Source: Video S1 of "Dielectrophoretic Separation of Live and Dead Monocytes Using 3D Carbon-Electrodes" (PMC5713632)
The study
The authors work with human U937 monocytes (a myeloid leukaemia cell line), using live and dead cells from the same culture flask. They put the cells in a microfluidic channel containing 3D carbon electrodes and test how they respond to a non-uniform alternating electric field (dielectrophoresis) and to fluid flow.

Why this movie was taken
It is the only supplementary video and shows a mixed live and dead cell suspension in the chip. It is greyscale, from an upright light microscope with a 10x objective, in a single panel. There is no fluorescent marker, and no colour separates live from dead cells. The electrodes are posts 50 µm in diameter and 100 µm high, arranged in rows. The buffer is low-conductivity sucrose/glucose/BSA (20 µS/cm). The signal was 20 Vpp, either swept from 50 kHz to 1 MHz or held at 300 kHz with flow of 1 to 10 µL/min; which applies here is not stated. Characterisation images were taken at 1 frame/s, but this movie's timing is not given. No clock or scale bar is visible in the frames checked.

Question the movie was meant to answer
How do cells in the mixture move or stay relative to the electrodes under the field and any flow, and do all cells behave alike?

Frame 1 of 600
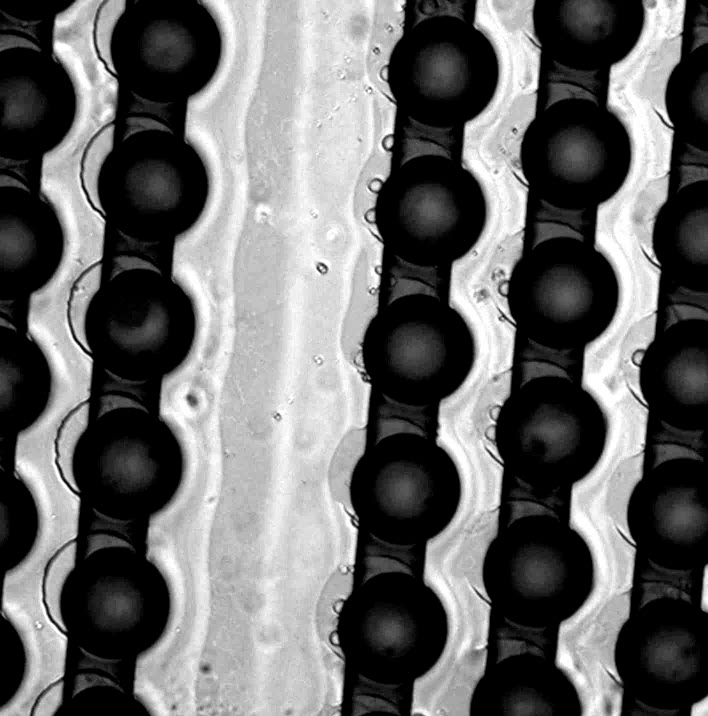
The system is a suspension of U937 monocytes, live and dead, among rows of carbon posts that make an alternating field strongest near the electrode surfaces. A live monocyte keeps an intact, insulating membrane around an ion-rich cytoplasm. In this very dilute buffer, at a few hundred kHz, the field is known to couple through such a membrane into the conductive interior, so the cell polarises more than the medium and is drawn to the posts (positive dielectrophoresis). A dead cell with a leaky membrane loses its ions, so its pull should be weaker or even reversed. The experiment asks whether that difference in membrane integrity separates the cells, perhaps against flow drag.

Already, several smooth, round cells lie against the flanks of the posts and their connecting bases, singly or in small groups, while smaller, darker or granular bodies lie in the wide lane between rows. That is the arrangement expected if live cells were already being attracted, but settling, adhesion or earlier flow could also have put them there, and one frame cannot show whether the field is on. Nothing here labels viability: the smooth cells are probably live, and the small bodies could be shrunken dead cells or debris. Cells hidden by the opaque posts cannot be counted.

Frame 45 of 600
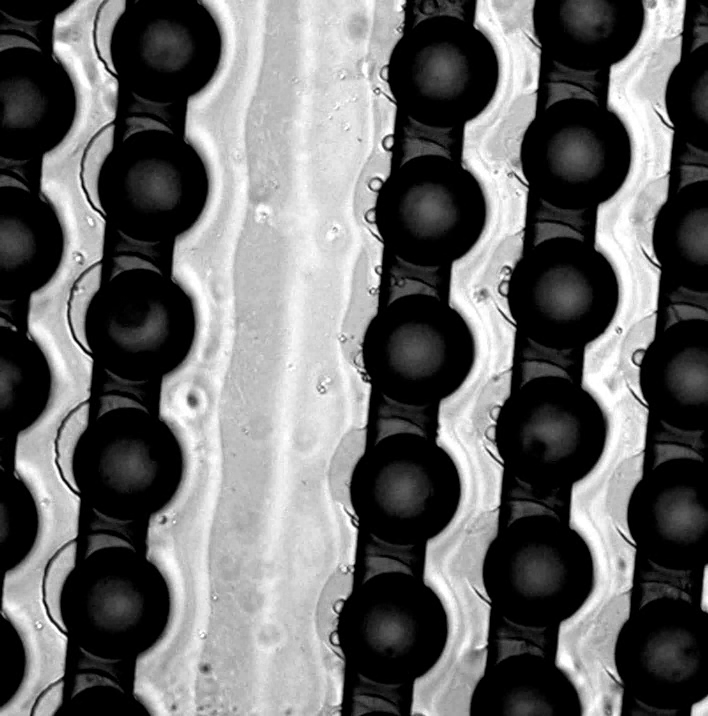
A slow flow across the rows probably already carries the loose bodies, so their movement toward the electrodes does not show that the field is on. Bodies just leaving the opposite row move away from their nearest post, while those farther across move toward the collecting row: one shared direction, not attraction to whichever electrode is closest. The dark, round body beside that row creeps about two-thirds of a post diameter at a nearly even pace, then takes its largest step as it passes onto the connecting base between two posts. Fluid squeezing through the narrow gap would speed it there; positive dielectrophoresis, steepening near the posts, could add to this. Two smaller bodies farther along share the crossing direction but have an opposite lengthwise component, as fluid bending toward different gaps would give them. In the narrow lane, a granular body creeps up against a post beside a smooth cell.

Responses differ. The smooth cells on the flanks stay put, trapped or adhered, apart from one that may edge very slightly along its flank. Blurred bodies at another height appear and vanish, probably carried faster. Small and dark bodies travel as readily as others, so movement does not identify dead cells or debris.

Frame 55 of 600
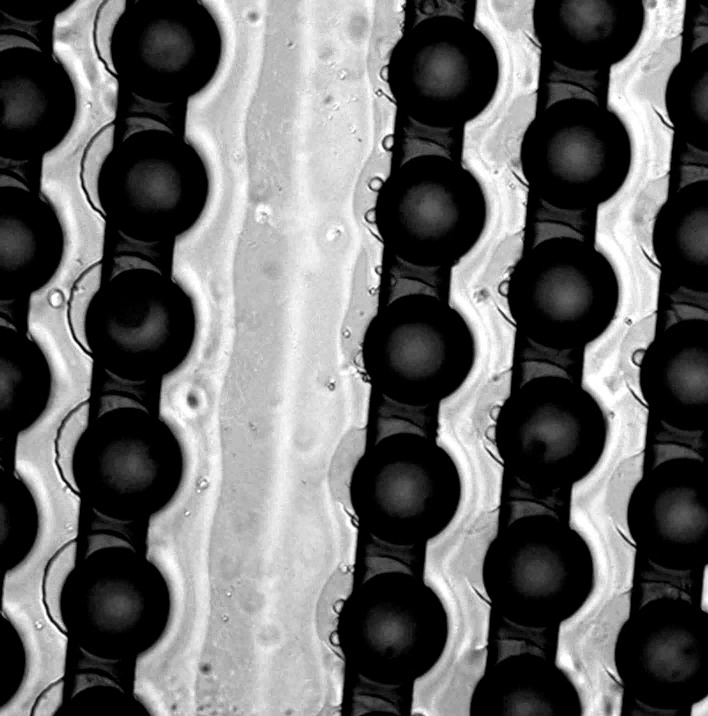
The shared drift continues and explains these movements better than attraction. The dark, round body that reached the connecting base does not lodge there: it crosses the base toward the far side and darkens into the post's edge. Two small bodies in the wide lane edge toward the collecting row. What appears to be a single granular body leaves the opposite row and moves into that lane, the reverse of simple attraction to its nearest electrode. A smooth, round cell in the narrow lane beyond also approaches a post with the same slant.

Smooth cells hold their places, mostly on the flanks facing this drift. Slow flow probably delivers cells there, with dielectrophoresis or adhesion retaining them. The granular body beside a smooth cell is not abruptly lost: it keeps creeping along the flank and slides behind the post's opaque edge while its neighbour remains. Its contact is therefore looser than that of the smooth cell, but whether it is leaky, fragmented or simply not attached cannot be seen.

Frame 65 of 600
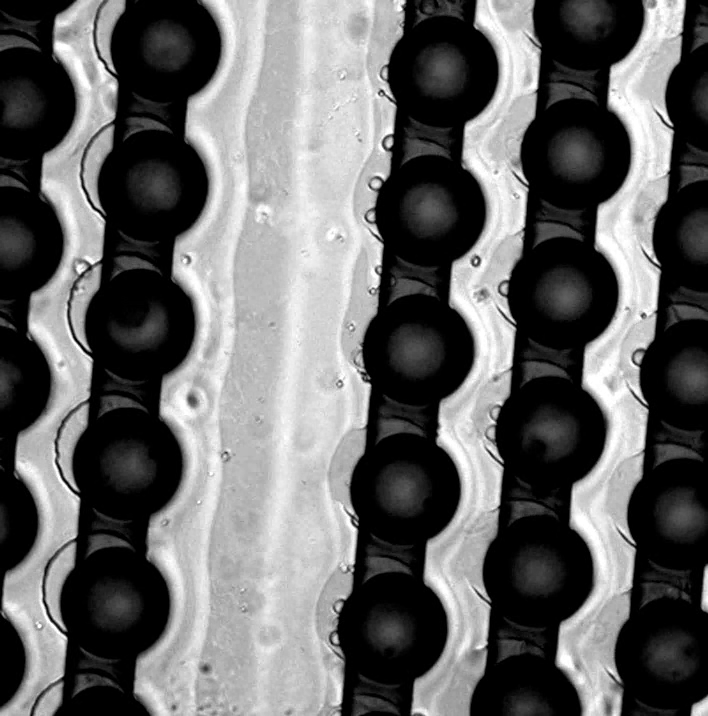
Carriage by the fluid now looks like the main cause of motion. The smooth cell nearing a post and the granular body crossing the wide lane from the opposite row follow almost the same slant over similar distances, about a third of a post diameter. Positive dielectrophoresis alone should make their paths depend on the nearest electrode and on cell polarisability. The dark body emerges from the far side of the collecting row; because it was seen on the connecting base beforehand, it is very probably the same body, carried through the gap without capture. Another body appears beside the opposite row, probably by the same route over a low base.

Two small bodies near the collecting row creep only slightly and do not visibly speed up toward it. They may lie in slow fluid near the floor, or drag on it. Smooth cells on the flanks remain held, by field trapping or adhesion. A few bodies in open lanes are equally still, probably stuck to the floor, so immobility alone indicates neither trapping nor viability.

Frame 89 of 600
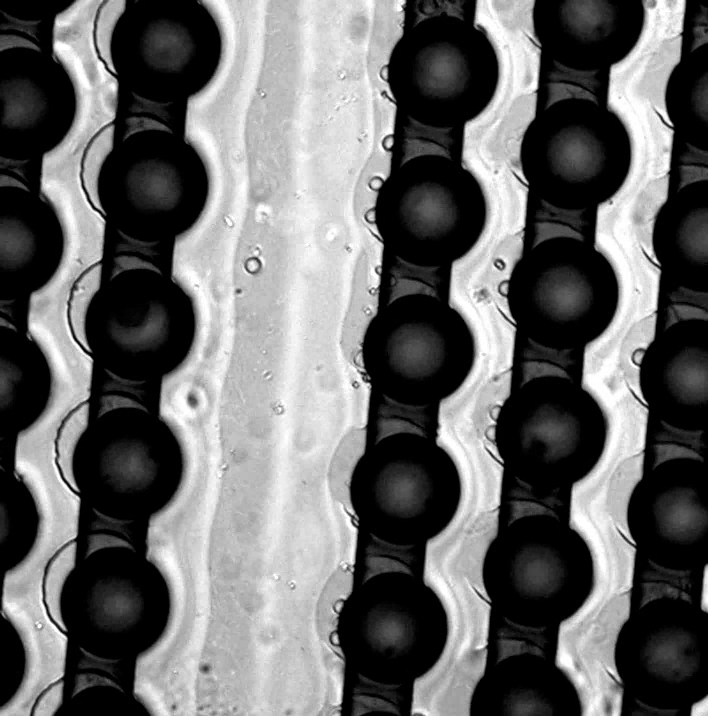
The flow is now carrying even a smooth, round cell through a row of posts without capture. This large cell comes out of the gap between two posts of the row across the wide lane from the collecting cells. It is probably the body that had just reached the far side of that gap. It then travels about two-thirds of a post diameter into the wide lane, its steps shortening as it goes. Slower fluid beyond the narrow gap could explain that slowing, as could a backward pull by positive dielectrophoresis too weak to stop the cell. A smaller body ahead, an elongated one and the granular one crossing the lane all move the same way.

The smooth cells on the collecting row stay held while a small dark body drifts up against a neighbour there. Retention is therefore selective, but my link between smooth shape and capture is weakened: height in the channel, viability or adhesion could decide.

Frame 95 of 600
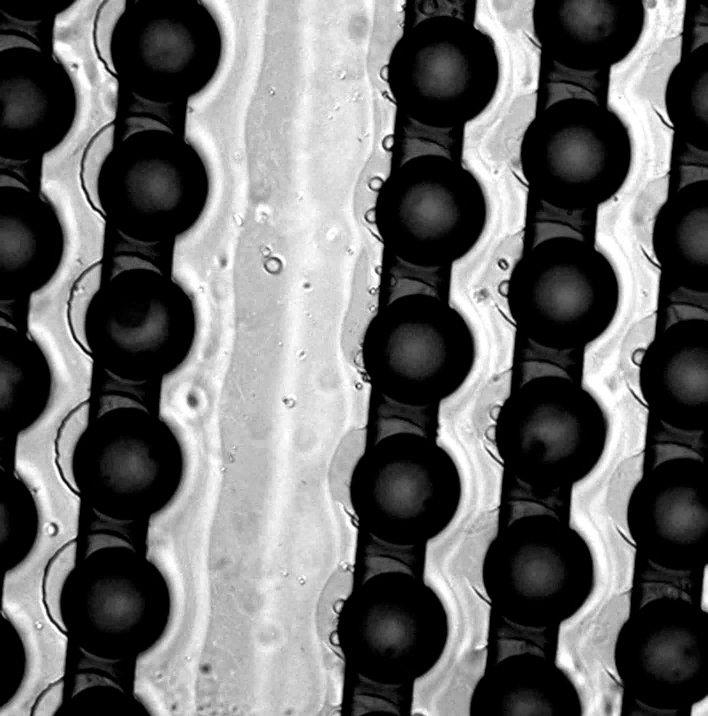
The flow keeps carrying cells across the wide lane, but not all at the same rate. The large, smooth cell advances about one of its own diameters farther from the row it passed through, more than the granular or elongated bodies near it. A strong backward pull on this cell is therefore less likely than I suggested, though a weak one could remain. A small, dark body that lay just behind it now seems to be well ahead, having travelled roughly three times as far; the move falls in one jump, so its identity is probable rather than certain.

Pressure-driven flow is known to be slowest at the channel walls, so the differing speeds probably reflect height as much as polarisability or viability. A round body also appears in the narrow lane behind the opposite row, so delivery continues. The smooth cells on the collecting row do not shift as other bodies pass: they are firmly held, although field trapping and adhesion still look alike.

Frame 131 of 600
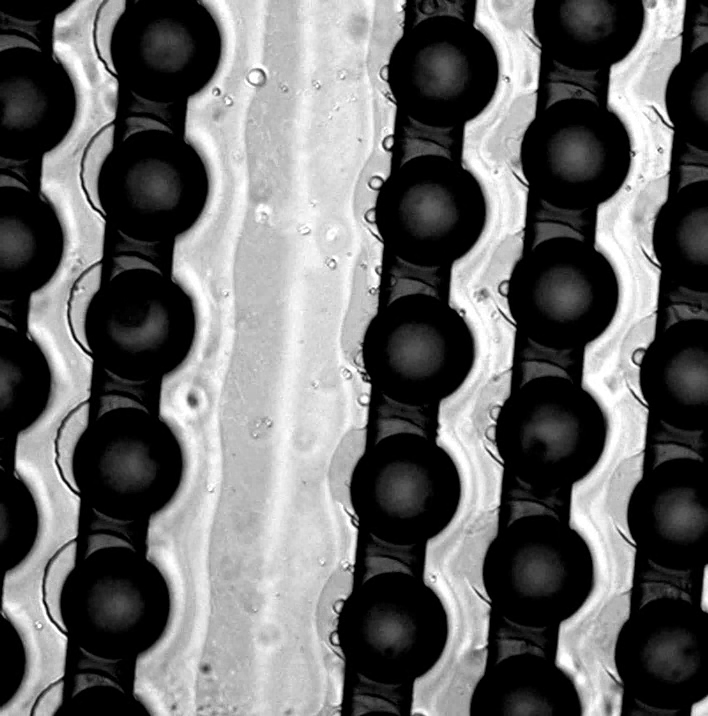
The flow brings the large, smooth cell to the collecting row and onto the connecting base, and the row does not keep it. The cell crosses the wide lane at a nearly steady pace, about twice that of the two granular bodies near it. It is then visible against the base, well past the upstream edge, having moved about one and a half times as fast as in the open lane, before it is lost toward the downstream post. Fluid squeezing through the gap fits this acceleration; positive dielectrophoresis could add to the approach but does not stop the cell.

Size does not simply set speed. A second, smaller smooth cell enters the wide lane later and crosses toward the neighbouring gap almost twice as fast as the large one, so height in the flow is probably more important. Another large, smooth cell emerges from the opposite row near two smaller bodies, repeating the first cell's passage. In the narrow lane, the dark body that had passed the collecting row comes up beside a held cell on the next row and slips behind the post's edge; its fate is hidden. Cells already on the collecting flanks hardly move, so retention is selective. Smooth, round shape does not predict it, and viability remains untested.

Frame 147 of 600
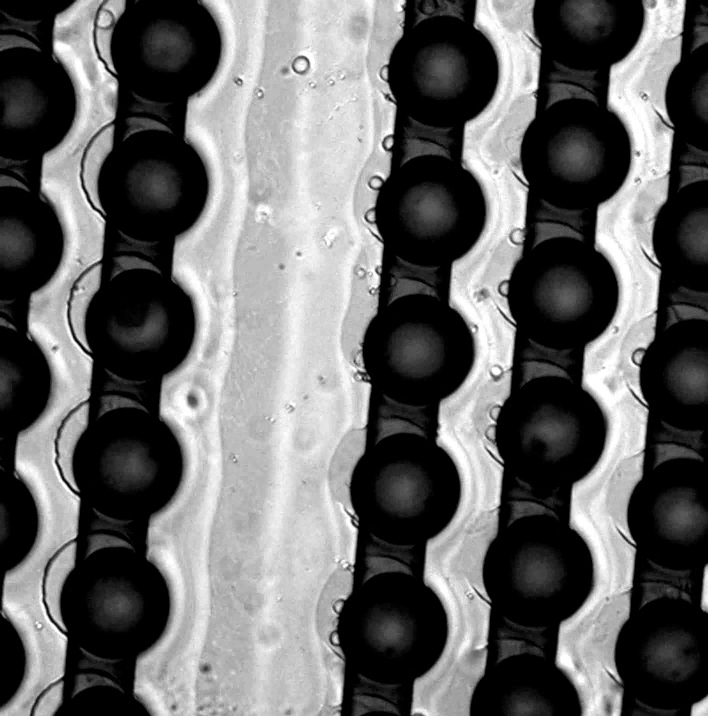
The flow now visibly carries smooth, round cells past the collecting row. The large cell last seen on the connecting base emerges from the downstream side of the post, and the smaller cell that was crossing the wide lane emerges from the neighbouring gap; both cross the narrow lane to the next row. Their positions before and after the hidden stretch match a steady crossing, so these are very probably the same cells, and the base has captured neither. The large one slows again in the lane beyond the gap. Smooth cells already on the flanks hardly move.

In the wide lane, the next large cell slows by about a third as it leaves the opposite row behind, as expected where fluid spreads out beyond a gap. Two small, dark bodies appear near the opposite row and probably cover about five times its distance in the last step, keeping their spacing. Height in the flow therefore matters more than size. Two granular bodies drift toward a gap with a lengthwise component opposite to the large cell's, so the slant is not universal: fluid funnelling between posts could bend paths, as could field attraction. Viability remains unresolved.

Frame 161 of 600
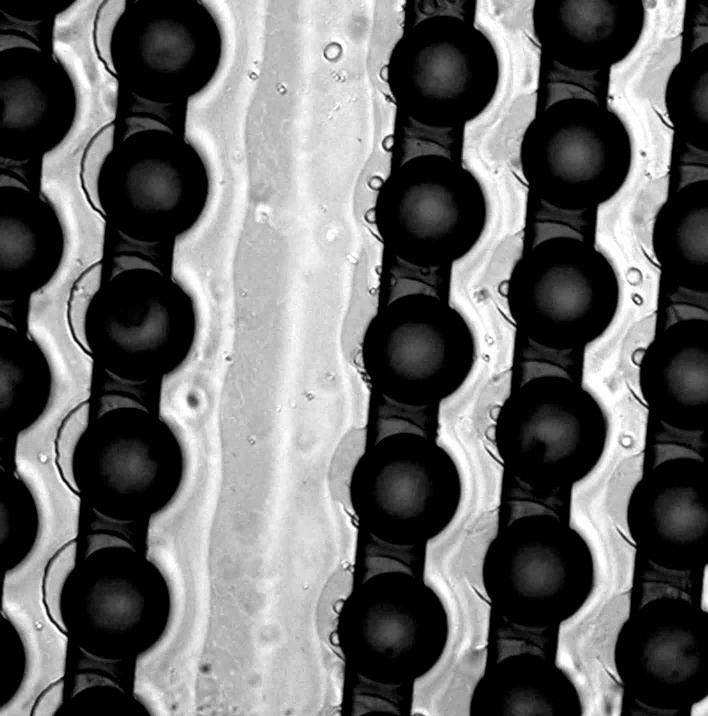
The flow carries a smooth, round cell through another row without capture. It is the large cell that has already crossed two rows, and its third passage is the clearest: it goes from the upstream side, over the connecting base and into the next lane. It is fastest across the base and slows beyond it, as expected of fluid speeding up in a narrow gap; a backward pull from positive dielectrophoresis could add to the slowing but does not hold the cell. The smaller smooth cell crosses the neighbouring gap too.

A similar round cell stays on the upstream flank of the post beside that first gap. Since the two lie so close, coarse differences in flow or field along the chip cannot easily explain their different fates; height, contact with the electrode, adhesion or membrane integrity could. One passing cell has now met three rows without being kept, so its escape is unlikely to depend on a single faulty post.

The next large cell in the wide lane keeps creeping toward the collecting row, while the collected cells there hold. No cell is seen released, and viability remains untested.

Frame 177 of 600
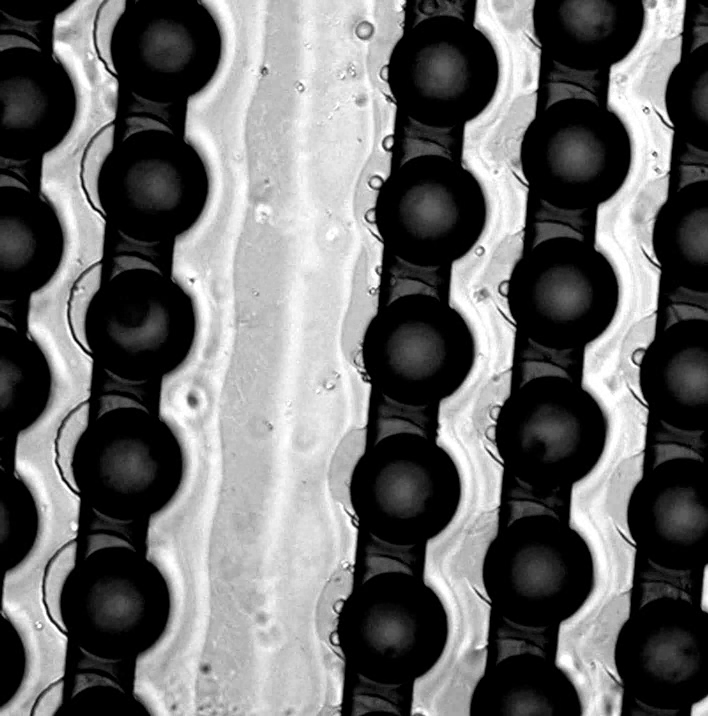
The flow keeps carrying bodies through the rows while the collected cells hold. A small round body lying over the collecting row's connecting base probably slips behind the next post, reappears at its downstream edge, then drifts free into the narrow lane, slowing as the passage widens. At about half the diameter of the large smooth cell, it could be a shrunken dead cell or fragment with little dielectrophoretic pull, though viability is untested. A granular body from the wide lane also approaches that base and is lost from view without visibly lodging.

The large smooth cell advances about a third of a post diameter toward the collecting row, roughly twice as far as a granular pair, with only slight quickening. Its centre darkens, probably because it changes height; sinking, fluid motion or the field could do this.

The two bodies beyond the second collecting row leave their lane, and neither appears newly held on the next flank. Retention thus remains selective, with trapping and adhesion still indistinguishable.

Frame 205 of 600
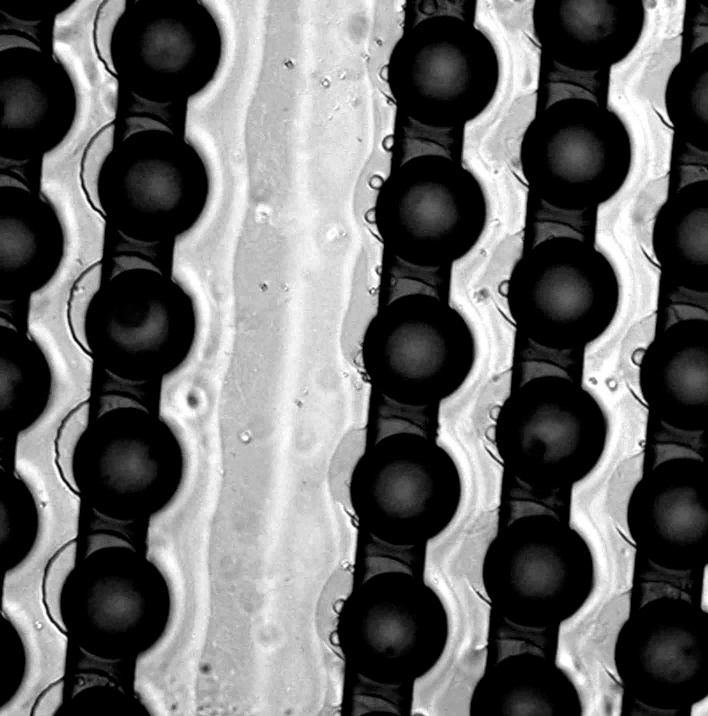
The flow keeps delivering cells, and the second large, smooth cell reaches the collecting row without being seen to lodge. It speeds up to about a third above its earlier pace near the gap, then leaves the view. Both a steepening dielectrophoretic pull and fluid funnelling fit this modest acceleration. A cell of the same size soon appears at the edge of the view beyond the same row, at the distance a base crossing would give, so it probably passed.

Speeds differ widely. Blurred, dark bodies probably cross much of the wide lane while granular ones creep a fraction of a post diameter, and one small body gains on another on nearly the same line. Height in the flow explains this more easily than viability. A smooth, round body leaves the opposite row and slows gradually as its gap widens.

The granular pair edges steadily to the collecting flank without speeding up, so slow flow could deliver it; lasting capture is unproven. A second small body follows the first past the same post. Most collected cells stay fixed, but one has now crept more than 1 µm along its flank since the start, so trapping or adhesion does not pin every cell completely.

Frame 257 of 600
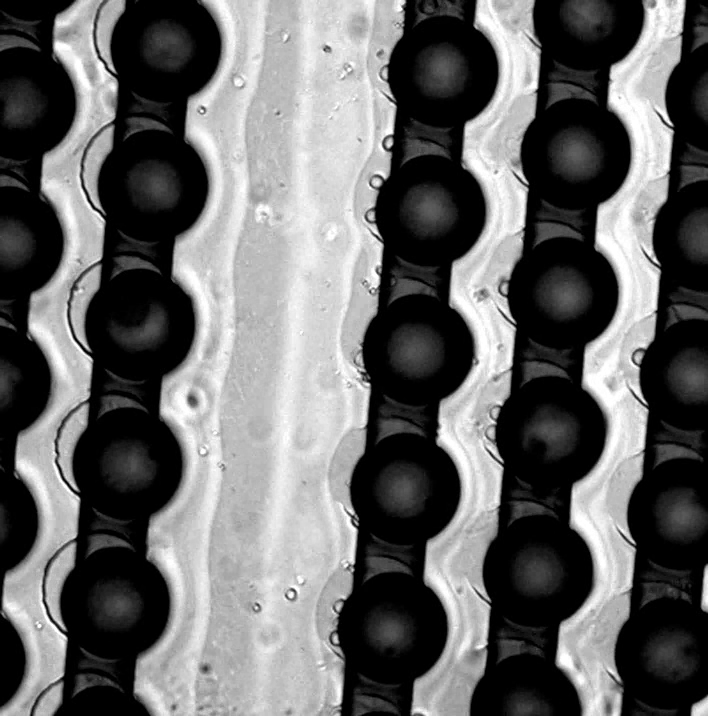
The flow sweeps another large, smooth cell straight past the collecting row, even though it touches or skims the flank just beside two held cells. The cell probably crosses the wide lane, the base and the next row. It advances about half a post diameter at a time in the open lane, roughly doubles that pace across the gap, and is slower on average beyond it. This is the rise and fall expected of fluid squeezed between posts. Attraction to the electrode could add to the approach and hold back the exit, but drag far outweighs any such pull on this cell, and its path bends as expected of fluid winding between staggered posts.

Three smaller bodies start near its path yet cross only about one and a half post diameters while it covers about four, and in much longer time. Height in the flow probably explains this, though size could contribute. Elsewhere, a smooth cell overtakes a granular body; both reach the collecting base but are not clearly visible there at the end, so they passed or are hidden.

Other bodies creep out close behind an opposite post, where sheltered fluid or weak attraction could slow them. The held cells barely shift, so proximity to an electrode alone does not ensure capture; viability remains untested.

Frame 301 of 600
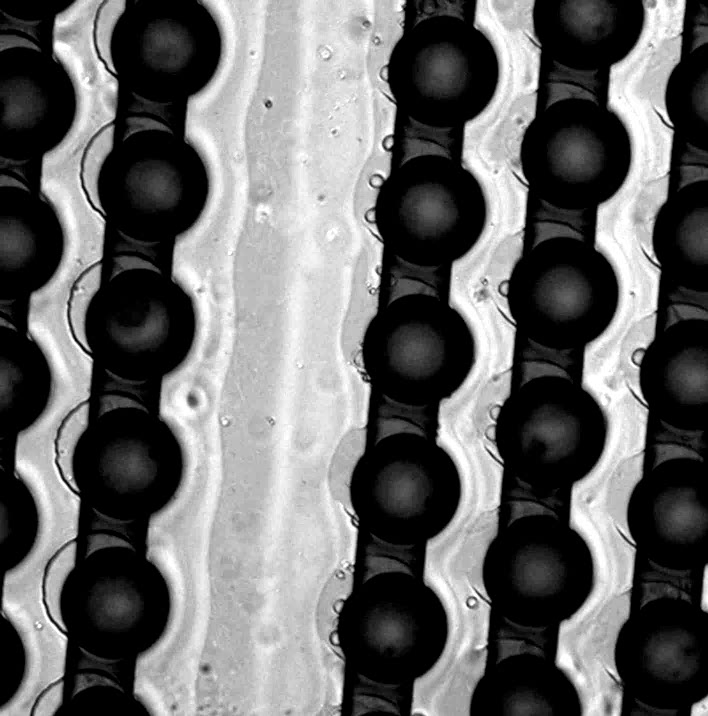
The flow continues to sort bodies by where they travel rather than by visible appearance. The leading smooth cell in the wide lane reaches the collecting row, shows as a darker body over the connecting base, emerges beyond the same gap and moves on toward the next post. It is therefore carried over the base without capture. The smaller body behind it takes the same approach more slowly and ends beside another body on the collecting flank. This could be the start of retention, but it has not yet been seen to stay.

Upstream, a dark, round body creeps steadily while a smaller dark one just ahead moves roughly five times as fast later in the interval, which again fits different heights in the flow. Another small, blurred group nears held cells, then disappears without visibly joining them. The held cells barely shift, so capture is stable but rare; trapping, adhesion and viability still cannot be separated.

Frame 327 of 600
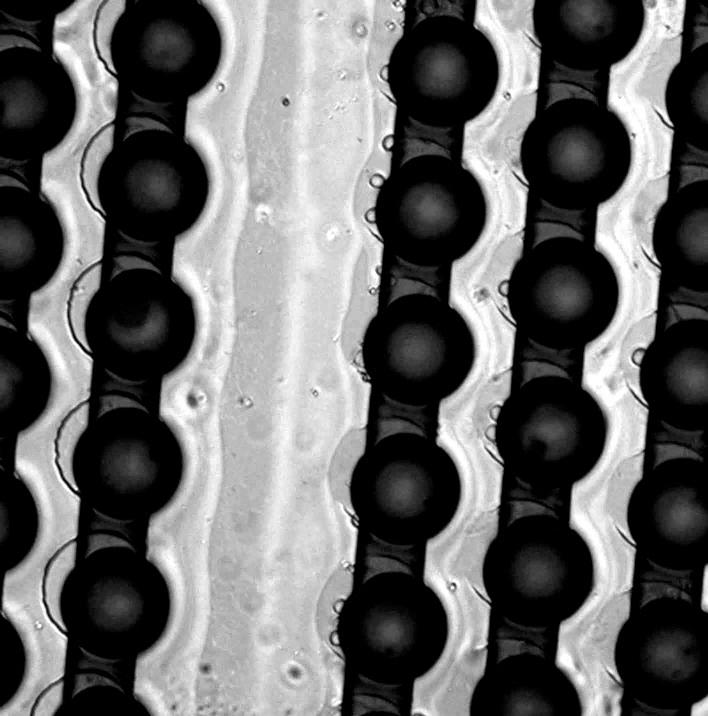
The flow carries off the body that had just reached the collecting flank, so its contact was not capture. The small body touches the material on the flank, slips onto the connecting base, crosses it and appears beyond the row, while the held bodies it touched stay behind. A brief stop in the slow fluid beside a post can therefore look like the start of trapping.

The speed contrast is extreme. Two similar small, dark bodies leave the opposite row and cross over half a post diameter side by side in a few frames, then are gone. A dark, round body farther along needs the whole interval to creep about a sixth of a diameter. Such a gap fits heights spanning fast mid-channel fluid and slow fluid near a wall more easily than graded dielectrophoretic pull, though floor contact could also slow the creeper.

A smooth cell approaching the second collecting row is lost at its base, and a similar one soon moves off beyond it, probably the same cell passing uncaptured. Another large, smooth cell swings into the wide lane with a lengthwise component opposite to the granular pair's, again suggesting fluid winding between posts.

No new lasting capture is visible. Trapping, adhesion and viability remain unseparated.

